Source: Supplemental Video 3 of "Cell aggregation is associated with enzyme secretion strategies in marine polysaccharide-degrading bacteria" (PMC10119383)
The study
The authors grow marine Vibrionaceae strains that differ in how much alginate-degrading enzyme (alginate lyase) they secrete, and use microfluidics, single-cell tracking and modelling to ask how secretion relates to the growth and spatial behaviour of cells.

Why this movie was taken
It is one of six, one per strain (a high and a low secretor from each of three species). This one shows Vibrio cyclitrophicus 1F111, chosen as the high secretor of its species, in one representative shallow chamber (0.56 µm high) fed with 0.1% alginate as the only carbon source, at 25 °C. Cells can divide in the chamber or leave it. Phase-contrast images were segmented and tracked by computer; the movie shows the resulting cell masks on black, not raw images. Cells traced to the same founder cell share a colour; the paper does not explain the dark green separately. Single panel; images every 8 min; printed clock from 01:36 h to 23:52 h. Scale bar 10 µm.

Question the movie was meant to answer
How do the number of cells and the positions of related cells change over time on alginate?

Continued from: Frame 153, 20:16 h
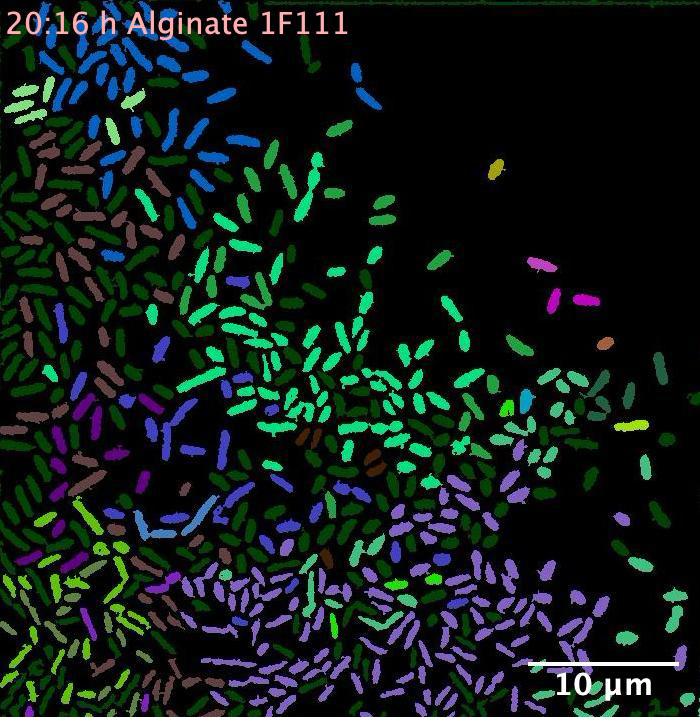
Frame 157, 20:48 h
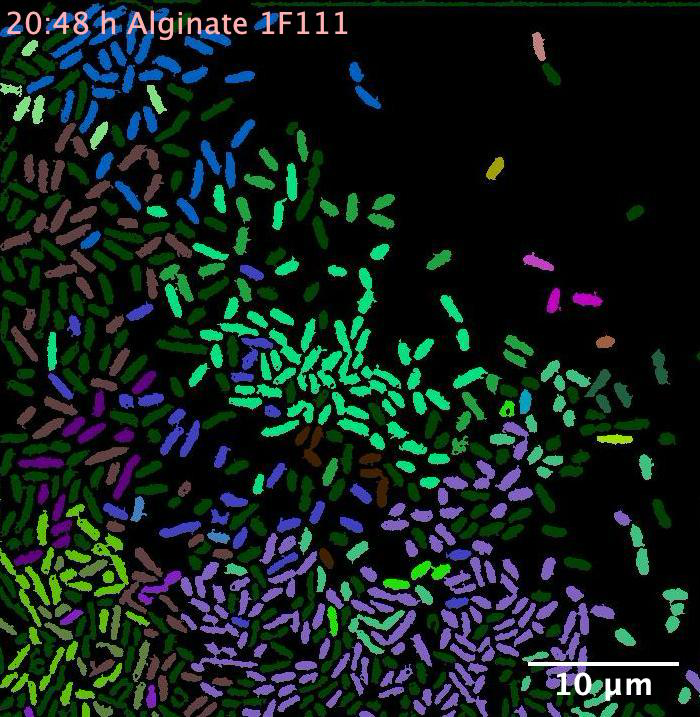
The population holds roughly steady, with settlement of the empty side continuing and movers still reshuffling the loose zone. By 20:32 h two rods stand end to end in the previously vacant upper right and keep their places through 20:48 h. No parent was there 8 min earlier, so they are arrivals, perhaps sisters that landed together. One gains a new lineage label only at 20:48 h, so a label can lag arrival.

Growth there remains slow: the pair beyond the top family and most of the earlier settlers stay put without clear lengthening. Attachment is also reversible or outgrown. The U-shaped line breaks up by 20:32 h after holding through 20:24 h, and the long-arrested 3.5 µm rod is replaced by one about half its length between 20:40 and 20:48 h. The latter fits division with loss of a daughter, or departure and replacement, so its arrest was not necessarily permanent.

The fixed 4.5 µm chain stays, although its label jumps to mobile neighbours at 20:40 h, falsely suggesting that kin dispersed.

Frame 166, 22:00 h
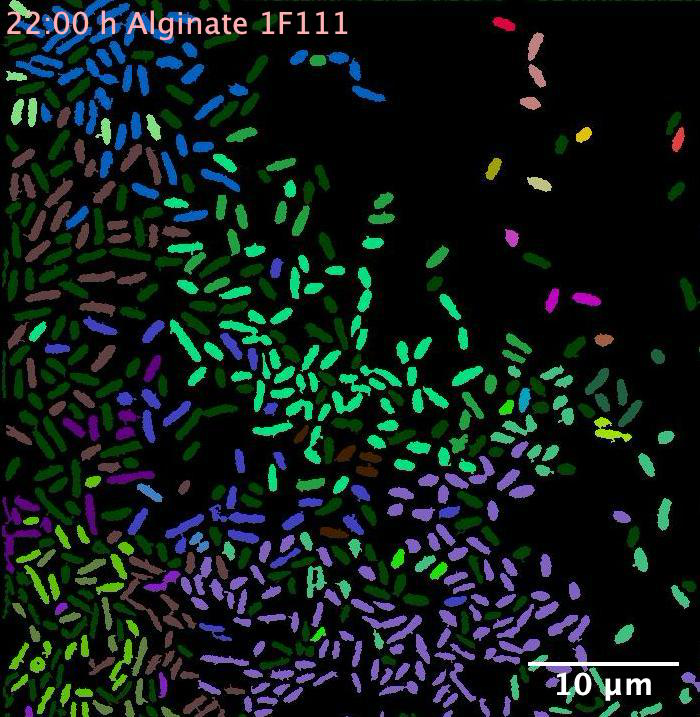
The empty side is filling mainly by settlement, with little growth by the cells already there, while the total shows no clear change over 72 min. One new rod stands there by 21:04 h and two more by 21:20 h, all too far from the earlier settlers to be daughters pushed out by growth, and all still there at 22:00 h. The end-to-end upper-right pair gains a third rod by 21:52 h, although neither member shortens, so it probably arrived.

Meanwhile, earlier settlers and the two rods beyond the branched cluster's edge keep nearly the same lengths. Scarce alginate products or slow physiology could explain this. Between 21:52 and 22:00 h, mobile cells line up beside the long-fixed pair beyond the top family, too quickly for growth, so attached cells may help others lodge.

Labels again pass from stationary rods to newcomers, so shared labels here do not establish kinship. The pale-green family stays at six, and the branched cluster keeps its outer arm as loose rods reshuffle around it.

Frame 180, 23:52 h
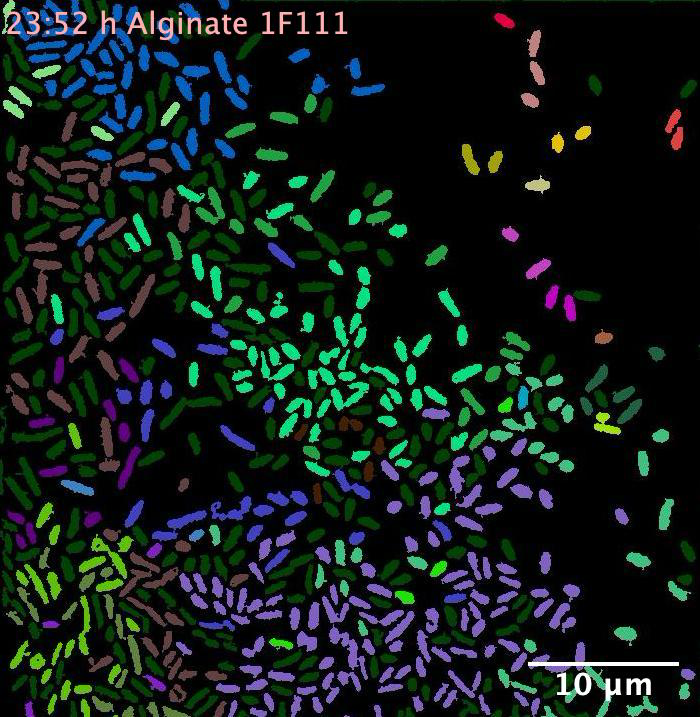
The population ends near a dynamic balance: total cell number shows no clear change over 112 min, so departures, slow growth or both still offset division and arrivals. On the empty side, settlers including the upper-right trio keep their places and nearly the same lengths. Near one of them a second rod stands by 22:16 h, too large to be its daughter, so it probably arrived. Apparent doublings of two other labels mostly recolour rods already present.

The cells that lined up beside the long-fixed pair disperse by 22:16 h while the pair stays, weakening my suggestion that attached cells help others lodge. In the upper-left zone, rods reposition between images, and the pale-green family remains at six.

Since 01:36 h, two dozen rods have become several hundred. Families remain regionally clustered but interlace at their borders, probably because some kin attach while others move. Usable alginate products evidently reached spaced cells early, yet the sparse edge now grows little; scarce nutrients or slow physiology could explain this.

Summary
*V. cyclitrophicus* 1F111 grows on alginate by secreting lyases (known, not visible here) that release usable oligomers, and its cells then divide, attach, move or leave. From about two dozen rods at 01:36 h, the population reaches 50–60 by 04:24 h and about 180–190 by 07:12 h, with arrivals probably adding to division. It then pauses near 185–200 until 10:00 h while cells redistribute and mid-chamber clears. Growth resumes, reaching about 310–330 by 11:12 h and 450 by 12:24 h, and isolated rods also lengthen and divide, so usable products reach spaced cells. After about 12:30 h net growth slows: number creeps from roughly 530 at 15:20 h to about 640 by 20:48 h and then levels off, as departures, slow growth or both offset gains. Families at the lower edge form packed blocks, one lineage keeps an anchored branched core, and the upper-left families stay loose and mobile. After about 18:24 h rods settle the empty side, remaining fixed but growing little through 23:52 h, while the lower pack loses some of its cells.

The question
The movie answers partly. Cell number clearly rises from 01:36 to 15:20 h, with a pause at 07:12–10:00 h, then by only about another fifth until about 20:48 h, with no clear change afterwards. Kin neither form sealed clones nor mix fully: at 11:12–23:52 h families hold recognisable regions but interlace at their borders, with some relatives far away. Kinship is less certain than number, because many cells are dark green and labels jump between cells, so colours both undercount and overcount relatives. Division, departure and arrival cannot be fully separated. In the paper's matching movie of the low secretor ZF270, a few cells grow into coherent blocks of kin and number keeps climbing past 800 without a pause. The contrast fits more mixing in the high secretor, but one chamber each, with different starting numbers, cannot show that secretion causes it.

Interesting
1. Some cells hold their place for hours while kin scatter. A pair beyond the top family occupies nearly the same site from 11:12 to 23:52 h. It grows and divides at first, but from about 15:30 h its longer member adds only about 0.7 µm in nearly 8 h without dividing, so attached cells can become almost arrested. Persistence is fairly certain; identity and cause are not. Test: faster raw imaging, with adhesin and flagellar mutants.

2. Cells become shorter. Early rods are mostly 2–3 µm, while many late rods, especially on the empty side, are nearer 1–1.5 µm. This could be division outpacing growth as nutrients run short. The trend is moderately certain, though segmentation could contribute; the cause is a guess. Test: measure length and elongation per cell, then add alginate oligomers.

3. Settlement of the empty side begins late, after earlier visitors vanished. Conditioned surfaces, local oligomers or a switch in motility could favour staying. Arrival is fairly certain; the mechanism is unknown. Test: image flagellar and adhesion reporters while varying flow and oligomer supply.

